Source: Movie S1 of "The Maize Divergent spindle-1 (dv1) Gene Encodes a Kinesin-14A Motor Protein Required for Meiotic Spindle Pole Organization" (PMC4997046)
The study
The authors look for the gene behind dv1, a classic maize mutant of male meiosis, and compare meiosis in wild type, heterozygous (dv1-1/+) and homozygous (dv1-1) plants, using fixed and living cells.

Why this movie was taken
Fixed cells cannot show a dynamic process, so living male meiocytes were pushed out of anthers into culture medium and filmed. Five separate cells are shown one after another, following title text, in the order of Figures 4A-E: wild type, dv1-1, wild type, dv1-1/+, dv1-1. Microtubules carry CFP-tagged β-tubulin; DNA is stained with SYTO12. The caption says microtubules blue and DNA green, but the figure legend says microtubules white and chromosomes blue, and the frame seen looks white and blue. Imaged in 3D (20 µm range, 1 µm steps), one frame per 5 min; video frames seem to be repeated. A clock is printed, probably separate for each cell. Scale bar 10 µm.

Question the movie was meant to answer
How do microtubules and chromosomes behave over time in living meiocytes, and does this differ between genotypes?

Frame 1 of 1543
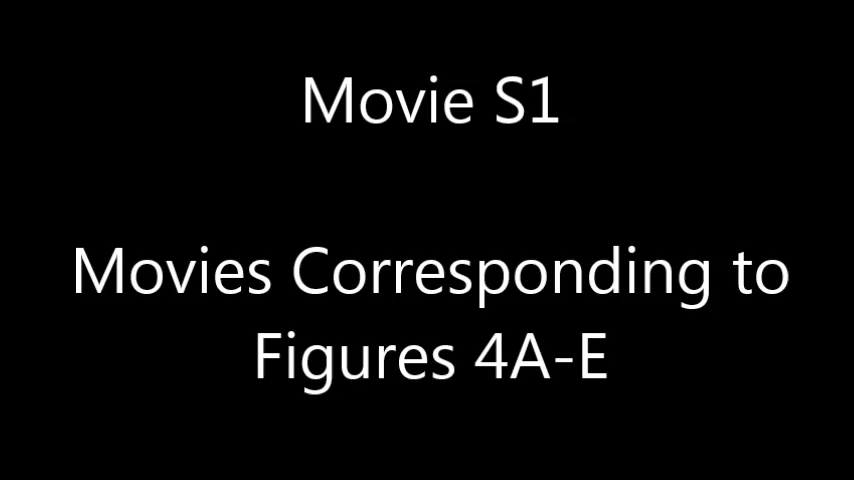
Maize male meiocytes, the cells that each divide twice to make four haploid microspores, are the subject here, but none is visible yet: the opening frame is only a title card, so it says nothing about meiotic stage or genotype. Each meiocyte must build a spindle without centrosomes. From other work on plant meiosis, microtubules form around the chromosomes once the nuclear envelope breaks down, and motors and crosslinkers then sort them into a bipolar array and gather their minus ends into poles. Kinetochore fibres align the paired homologues at metaphase I and separate them at anaphase I; a phragmoplast then builds the wall between the daughters, and meiosis II separates sister chromatids.

The dv1 name comes from "divergent" spindles, classically described in fixed cells as failing to converge at their poles. Minus-end-directed motors are natural suspects for such a fault, though fixed cells cannot show whether poles never focus or focus and then fall apart. CFP-β-tubulin will report microtubule assembly and SYTO12 the chromosomes, in two wild-type, two dv1-1 and one dv1-1/+ cells. The things to compare are pole focusing, chromosome alignment, the timing and evenness of segregation, and how many nuclei result.

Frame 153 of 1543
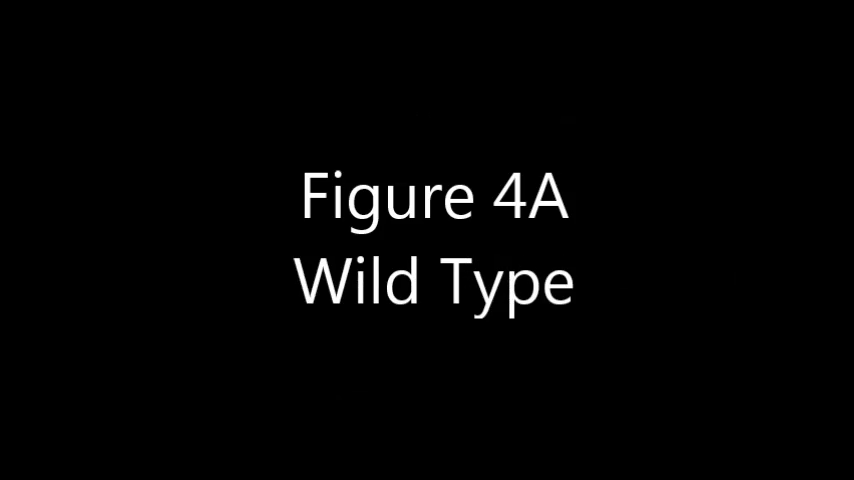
No meiocyte has appeared yet, so nothing about spindle behaviour can be read from this interval; the title card only tells us that the first living cell, that of Figure 4A, is wild type. That cell will serve as the reference for the mutant, because it should carry the normal pole-focusing machinery. It also tests the method: if a meiocyte squeezed out of its anther into medium can still gather its microtubules into poles and part its chromosomes evenly, then failures in the dv1-1 cells are harder to blame on culture, SYTO12 or the imaging light. One cell cannot show how much normal spindles vary, which is where the second wild-type meiocyte should help. Its stage at the start of filming is still unknown.

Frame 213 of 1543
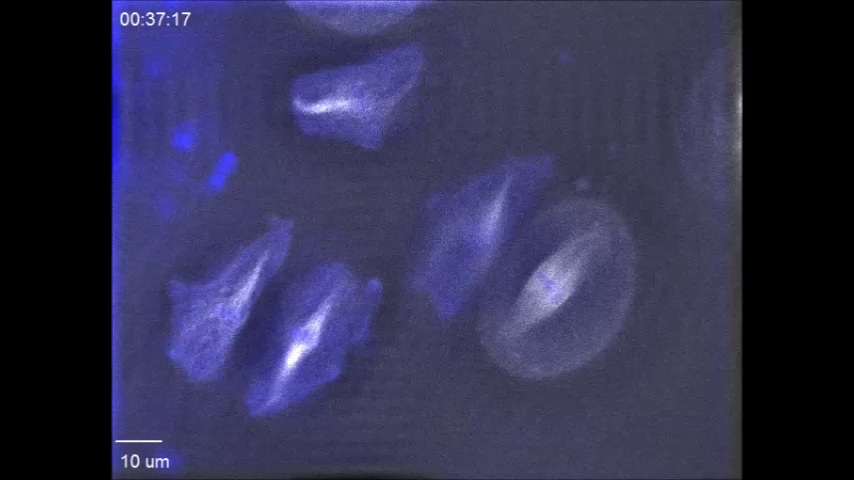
A wild-type meiocyte has built a bipolar spindle with its chromosomes near the equator, probably in late prometaphase or metaphase I, since the cell is still undivided. In the one rounded, smooth-edged cell, CFP-β-tubulin is densest in a spindle-shaped body that narrows at both ends, while a small SYTO12 patch lies mid-spindle. Without centrosomes, such tapering implies that minus-end motors and crosslinkers have gathered the fibres, although thin microtubule extensions run on toward the cell edge. The clock already reads about 37 minutes, so assembly itself is not seen here.

The field holds several meiocytes, so it offers more than the single reference cell I expected. However, the neighbours are shrunken and angular, with tubulin condensed into narrow bundles and more SYTO12 signal in their cytoplasm. They have probably lost water or been damaged during extrusion, with the dye perhaps binding cytoplasmic RNA. Their distorted spindles are therefore poor guides to normal meiosis, and culture stress remains a possible confounder for the mutants.

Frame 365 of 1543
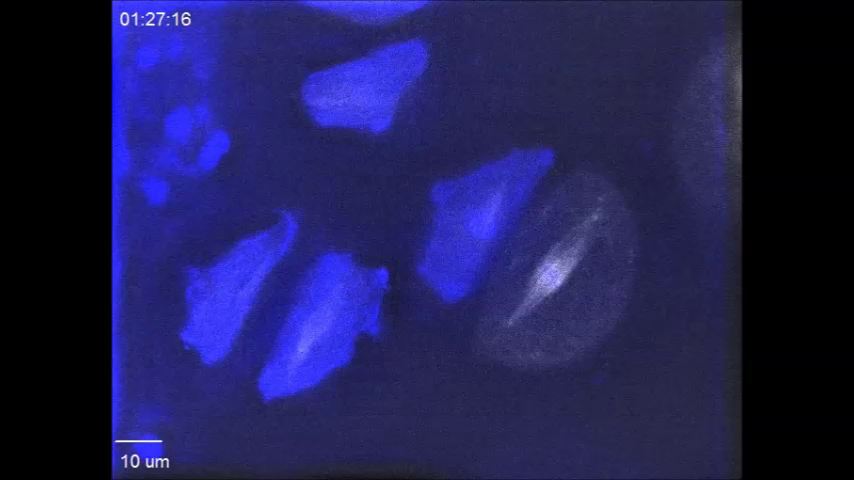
The wild-type meiocyte holds its spindle in a bipolar metaphase-like state for 50 minutes and makes it more compact. SYTO12-marked chromosomes stay at mid-spindle with no sign of separation, while the CFP-β-tubulin body slims by about a quarter, from roughly 9 to 7 µm, mostly after about 52 minutes, yet keeps nearly the same pole-to-pole length. Minus-end motors and crosslinkers are probably zipping fibres together and drawing their ends into sharper poles. Some microtubule loss could contribute; fading CFP is a weaker explanation, because the spindle stays about as bright relative to its cytoplasm. In similarly cultured wild-type maize meiocytes the metaphase I hold averages only about 15 minutes (PMC9031645), so this cell is probably delayed, either by a spindle checkpoint still waiting for tension on some bivalents or by culture stress.

The shrunken neighbours go the other way: their tubulin bundles fade into a diffuse haze while SYTO12 fills the whole cell, and none divides. This supports the earlier suspicion of damage; their membranes are probably leaking and admitting dye that binds RNA, as microtubules disassemble. The rounded cell excludes most of that dye, so it probably remains alive.

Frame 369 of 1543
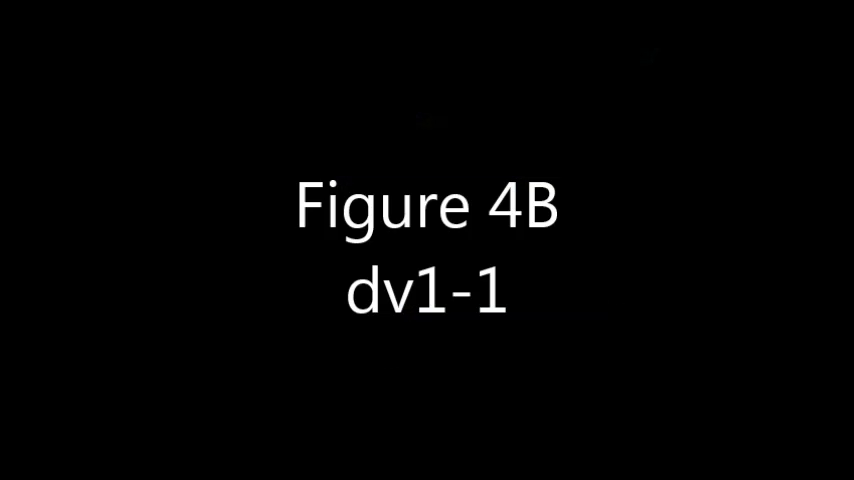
The wild-type meiocyte leaves view still in metaphase I-like arrest or delay: at about 1 h 27 min its CFP-β-tubulin spindle was bipolar and tapered, with SYTO12-marked chromosomes undivided at the middle, and a title card now introduces a dv1-1 homozygote. This first cell therefore shows that a cultured wild-type meiocyte can keep and sharpen focused poles, but, contrary to my earlier hope, it does not test anaphase or chromosome segregation under these conditions.

No dv1-1 cell is visible yet. If DV1 normally helps gather microtubule minus ends, the mutant's fibres should stay splayed or form several poles, even if chromosomes still reach an equator, because kinetochore attachment and pole focusing are partly separate jobs. Poles that form and then open would instead point to a maintenance fault. A shrunken, dye-filled mutant cell would be weak evidence for either.

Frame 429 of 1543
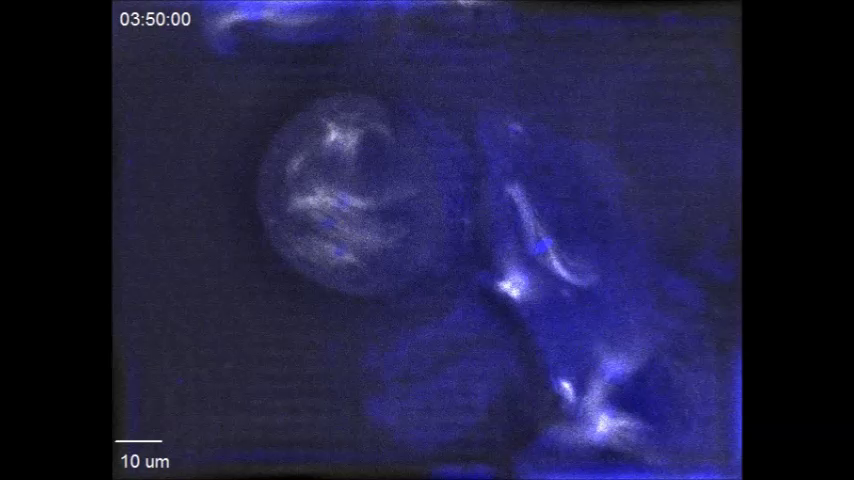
The dv1-1 meiocyte has assembled many microtubules but has not gathered them into a two-poled spindle. In the one rounded, largely dye-excluding cell, CFP-β-tubulin forms loose, roughly parallel bundles that stay spread at their ends, with a separate star-like cluster well away from them, unlike the tapered spindle of the wild-type cell. Nucleation and bundling therefore work, while minus-end gathering is at least incomplete; the outlying cluster may be a stray mini-pole or fibres no longer tied to the spindle. Small SYTO12 spots lie scattered across the bundles rather than in one compact patch, so bivalents are probably attached but poorly aligned, in a prometaphase-like state.

Disorder at this stage is not proof of the mutation: about 61% of wild-type maize meiocytes first build tripolar, multipolar or unpolarised arrays and then correct them (PMC9031645). What matters is whether this cell can do the same. The clock reads 3 h 50 min, so poles could have formed and opened earlier, and long culture may contribute. The angular, dye-filled neighbours again hold narrow tubulin bundles, one with a chromosome mass midway; shrinkage probably compresses these spindles, so they do not show normal focusing.

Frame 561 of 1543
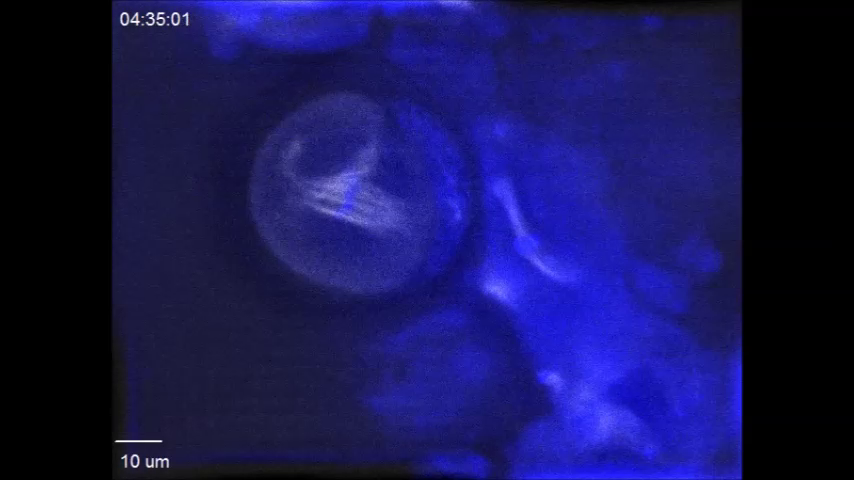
The dv1-1 meiocyte pulls its scattered microtubule bundles together sideways and aligns its chromosomes, yet still does not focus its poles. Over 45 minutes the CFP-β-tubulin bundles straighten, and the outermost one closes on the main array and merges by about 4 h 25 min. The outlying star-like cluster carries a small SYTO12 patch of its own; it opens into fibres that lean onto the array, and by about 4 h 30 min its chromatin has joined the rest, leaving curved side arms rather than a separate mini-pole. All the spots end in one narrow plate across the fibres, so the earlier scatter was a prometaphase stage, and kinetochore attachment and congression seem largely to work.

The spindle ends remain broad, with fibres running nearly parallel. Crosslinkers and sliding motors such as MAP65 and kinesin-5 probably still bundle fibres, while minus-end gathering lags or fails. In wild-type maize, wrongly shaped spindles are corrected in about 30 minutes and poles focus in about 13 (PMC9031645), so it is the persistence of broad ends that points to a fault. Poles that formed and then opened are not seen, at least since 3 h 50 min. No anaphase is visible.

The damaged neighbours lose tubulin contrast as their dye signal rises.

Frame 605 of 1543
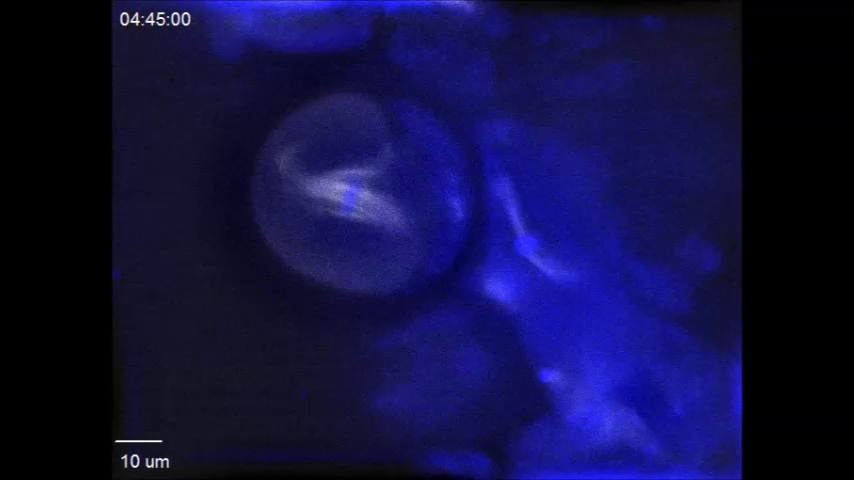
The dv1-1 meiocyte holds its chromosomes at the equator of a spindle whose poles are still not properly focused, and anaphase has not begun. From 4 h 35 min to 4 h 45 min the SYTO12-marked chromosomes remain one plate about 7–8 µm across and only about 2.5 µm thick, and it does not thicken. Faint paler lines within it are probably fibres crossing between bivalents rather than a gap between two sets. A steady plate fits bivalents held under balanced tension, with cohesin uncut, and suggests that biorientation does not require focused poles.

Around the plate, CFP-β-tubulin bundles draw together into a denser body, but on one side they still part into two diverging arms, and on the other a long curved arm runs toward the cell cortex. Lateral bundling thus continues without gathering all minus ends at two points.

The damaged neighbour's chromosome mass stays undivided.

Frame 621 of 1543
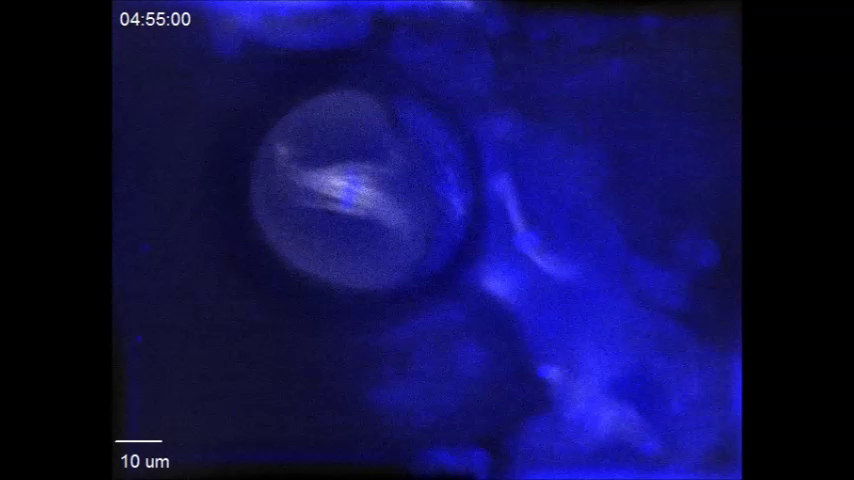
The dv1-1 meiocyte is still holding its chromosomes at the spindle equator. At 4 h 55 min the SYTO12 plate is about as thick as at 4 h 45 min, with no gap. Homologues released by separase would probably have moved several micrometres in ten minutes, so arm cohesin is probably still intact and the bivalents remain under balanced tension.

The microtubules do change: the side arm that diverged from the spindle fades back toward the main body, while CFP-β-tubulin stays dense around the plate. Unattached fibres are probably depolymerising or being drawn in by crosslinkers, though the arm could also have left the imaged volume. The long arm toward the opposite cortex persists with a small bright tip, and the other end stays broad and frayed. The array is thus becoming tidier without two proper poles.

In the damaged neighbour, the undivided chromosome mass becomes less distinct.

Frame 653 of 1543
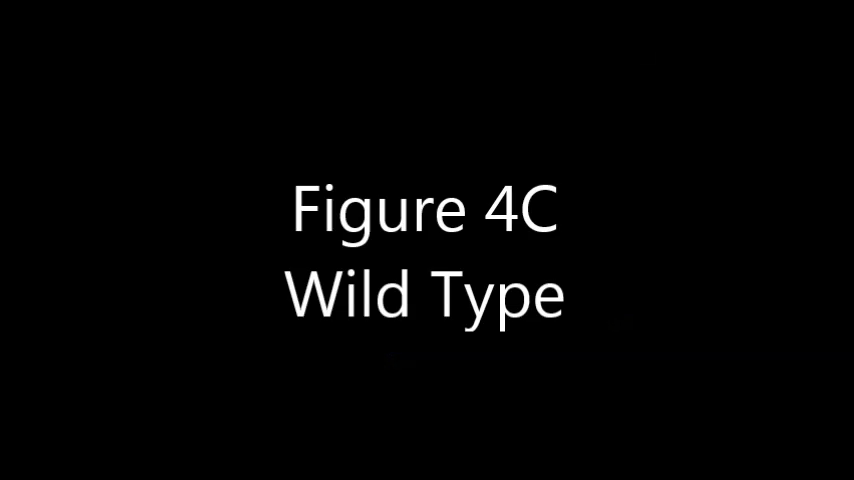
The dv1-1 meiocyte leaves view with its chromosomes aligned but, as far as the frames show, not separated, and a title card now introduces a second wild-type cell. When last seen at 4 h 55 min, the mutant had a compact SYTO12 plate inside dense CFP-β-tubulin bundles, with a long arm at one end and frayed fibres at the other. Over 65 minutes it thus achieved bundling and congression without two focused poles, which fits a defect in gathering minus ends better than one in microtubule assembly or kinetochore attachment. Whether such a spindle can part homologues evenly remains untested.

The comparison has a weakness: if the clocks count time in culture, the mutant was filmed hours later than the first wild-type cell, so ageing could add to its disorder. A wild-type meiocyte that focuses its poles at a similarly late time would weaken that explanation, and one entering anaphase would supply the missing segregation reference.

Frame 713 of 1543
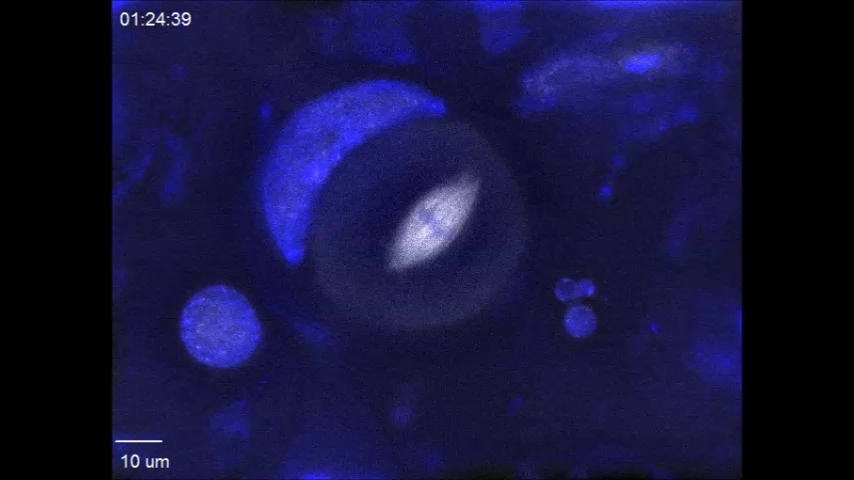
The second wild-type meiocyte has already built a compact, bipolar metaphase I-like spindle, with minus ends gathered at both poles. In this large, undivided, dye-excluding cell, CFP-β-tubulin is packed into a lens about 28 µm long that tapers at each end, with no stray arms reaching the cortex. Faint SYTO12 patches lie at mid-spindle, so bivalents are probably aligned there, though too dim to judge each one. The weak haze in the outer cytoplasm is probably unpolymerised tubulin.

The cell is thus a second wild-type example of focusing without centrosomes, and a cleaner one than the first, making dv1-1's frayed ends less likely to be ordinary variation. Its clock reads about 1 h 25 min, however, so the objection that the mutant was simply older in culture still stands. Anaphase has not been seen.

A crescent-shaped neighbour is filled with dye and shows no spindle; it is probably a damaged cell or fragment pressed against the living one.

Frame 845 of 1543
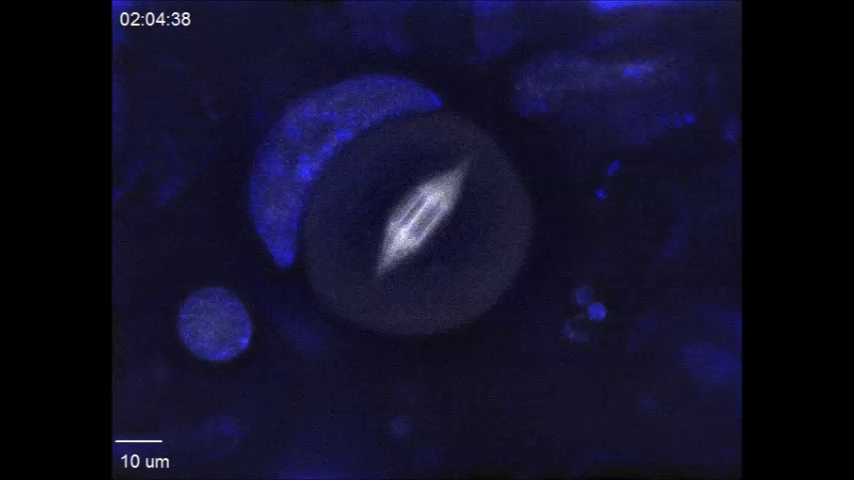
The wild-type meiocyte sharpens its metaphase I spindle and, in the last five minutes, begins to part its homologues. The CFP-β-tubulin lens lengthens from about 28 to 32 µm, mostly by 1 h 40 min, and then slims as both tips draw out to fine points. Sliding motors probably lengthen the array while minus-end motors and crosslinkers zip its fibres together, with some microtubule loss possibly helping to thin it.

Until 2 h, the SYTO12 patches sit at the equator on either side of a bright central bundle, as expected for bivalents attached to opposite poles. By 2 h 05 min they have abruptly become two sets centred about 6 µm apart along the fibres, with little SYTO12 signal left between them. This is early anaphase I: cohesin on the chromosome arms has presumably been cleaved, and kinetochore fibres are drawing the homologues apart.

Focused poles persist throughout, even as the chromosomes start to move, unlike dv1-1's frayed ends.

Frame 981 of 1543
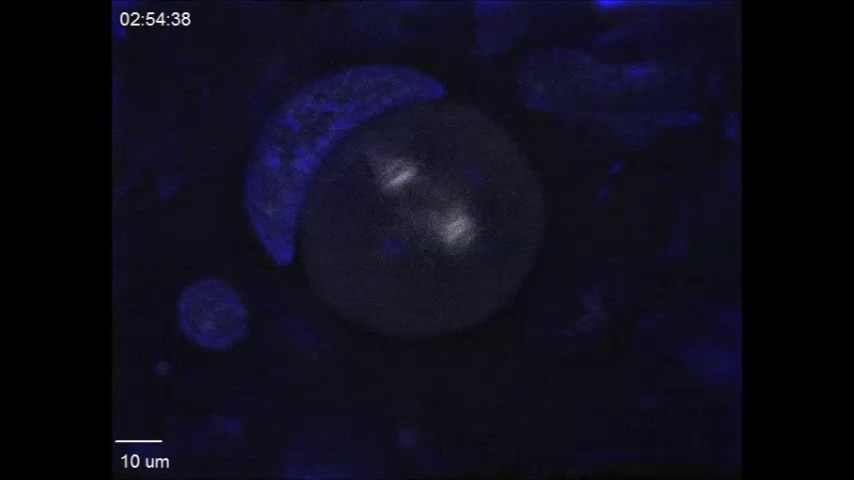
The wild-type meiocyte completes anaphase I and starts dividing its cytoplasm. By 2 h 10 min the homologue sets are already about 13 µm apart while both pole tips are still sharp; by 2 h 15 min two SYTO12 plates stand about 15 µm apart, with no visible laggards, and the tips have gone. Kinetochore fibres probably shortened as chromosomes moved poleward inside an intact spindle, which then collapsed.

Within five more minutes, CFP-β-tubulin leaves the pole regions and concentrates between the plates, where antiparallel crosslinkers such as MAP65 probably build a phragmoplast. This widens across the old spindle axis from about 2 h 25 min and clears from its centre from about 2 h 40 min, leaving two edge patches about 17 µm apart by 2 h 55 min, probably a ring in section. Microtubules likely disassemble where wall material has arrived and regrow at the rim, though the cell plate is unlabelled and the rim is still short of the cortex. The chromosome sets move steadily apart to about 23 µm, without drawing back, and compact into rounded nuclei, one of which fades, probably as it leaves focus.

Culture and imaging therefore permit normal-looking segregation here, giving the missing reference for dv1-1.

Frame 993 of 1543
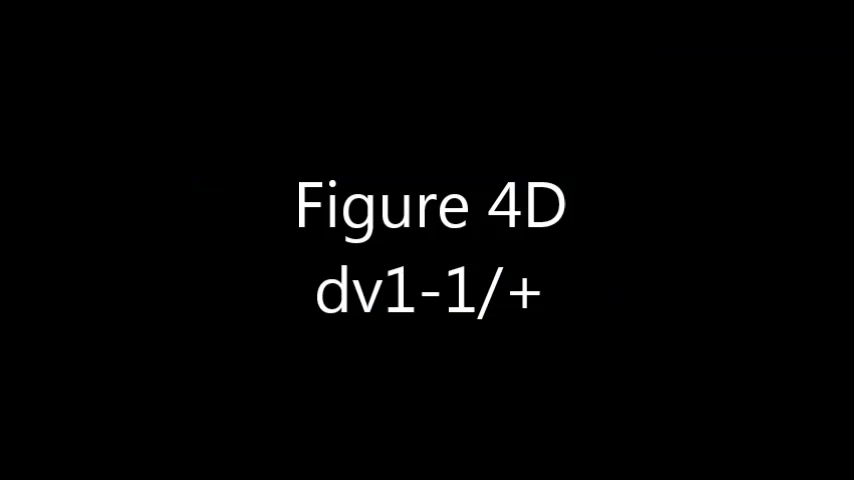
The wild-type meiocyte leaves view with cytokinesis unfinished: when last seen, at about 2 h 55 min, CFP-β-tubulin marked two phragmoplast edges between two compact SYTO12 nuclei, one of them now faint, still short of the cortex. It gives the normal sequence from focused spindle to segregation in two plates to an outward-growing phragmoplast, but it ended before the clock time at which the dv1-1 cell was first seen, so culture age is still not excluded as a contributor to the mutant's disorder.

The title card introduces a dv1-1/+ meiocyte, not yet visible. Because meiocytes are diploid, this cell should carry one normal and one mutant allele, making it a test of dosage. Tapered poles would suggest that one copy supplies enough pole-gathering activity, as expected for a recessive loss of function. Partly splayed poles would point to too little product, or to mutant protein interfering with normal protein, perhaps within a shared complex.

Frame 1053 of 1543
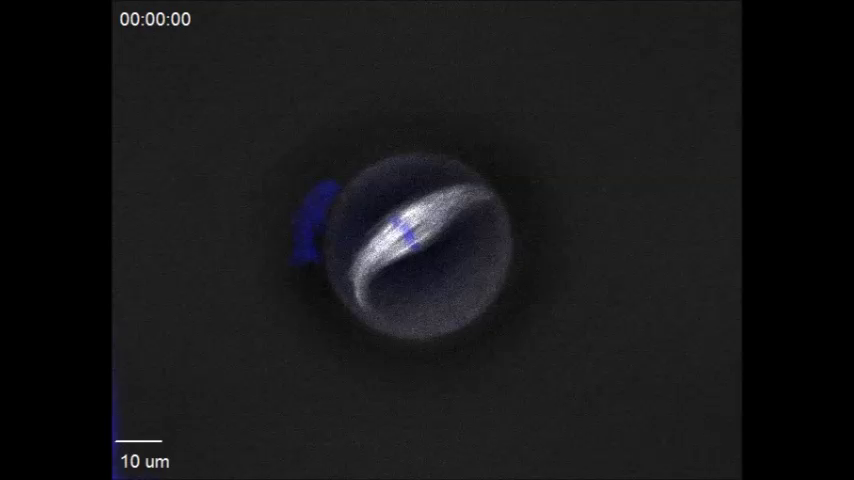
The dv1-1/+ meiocyte has aligned its bivalents in metaphase I on a bipolar spindle that is unusually long and bent. In this round, dye-excluding, undivided cell, SYTO12 marks a narrow plate about 8 µm wide across mid-spindle, so attachment and congression work with one normal allele. CFP-β-tubulin forms one dense array without the frayed ends or separate clusters of the dv1-1 cell. Yet it spans about 37 µm in a straight line, against 28–32 µm in the second wild-type cell, and both ends curve the same way: one as a narrow hooked tail, the other blunter, reaching close to the cortex.

One allele therefore seems to support bundling and much of the tapering, but perhaps not compact poles. Weak minus-end gathering could let sliding motors push fibres outward until they bend along the cortex; cell-to-cell variation is an alternative. The clock reads zero, so long filming did not cause this shape. Assembly occurred before filming.

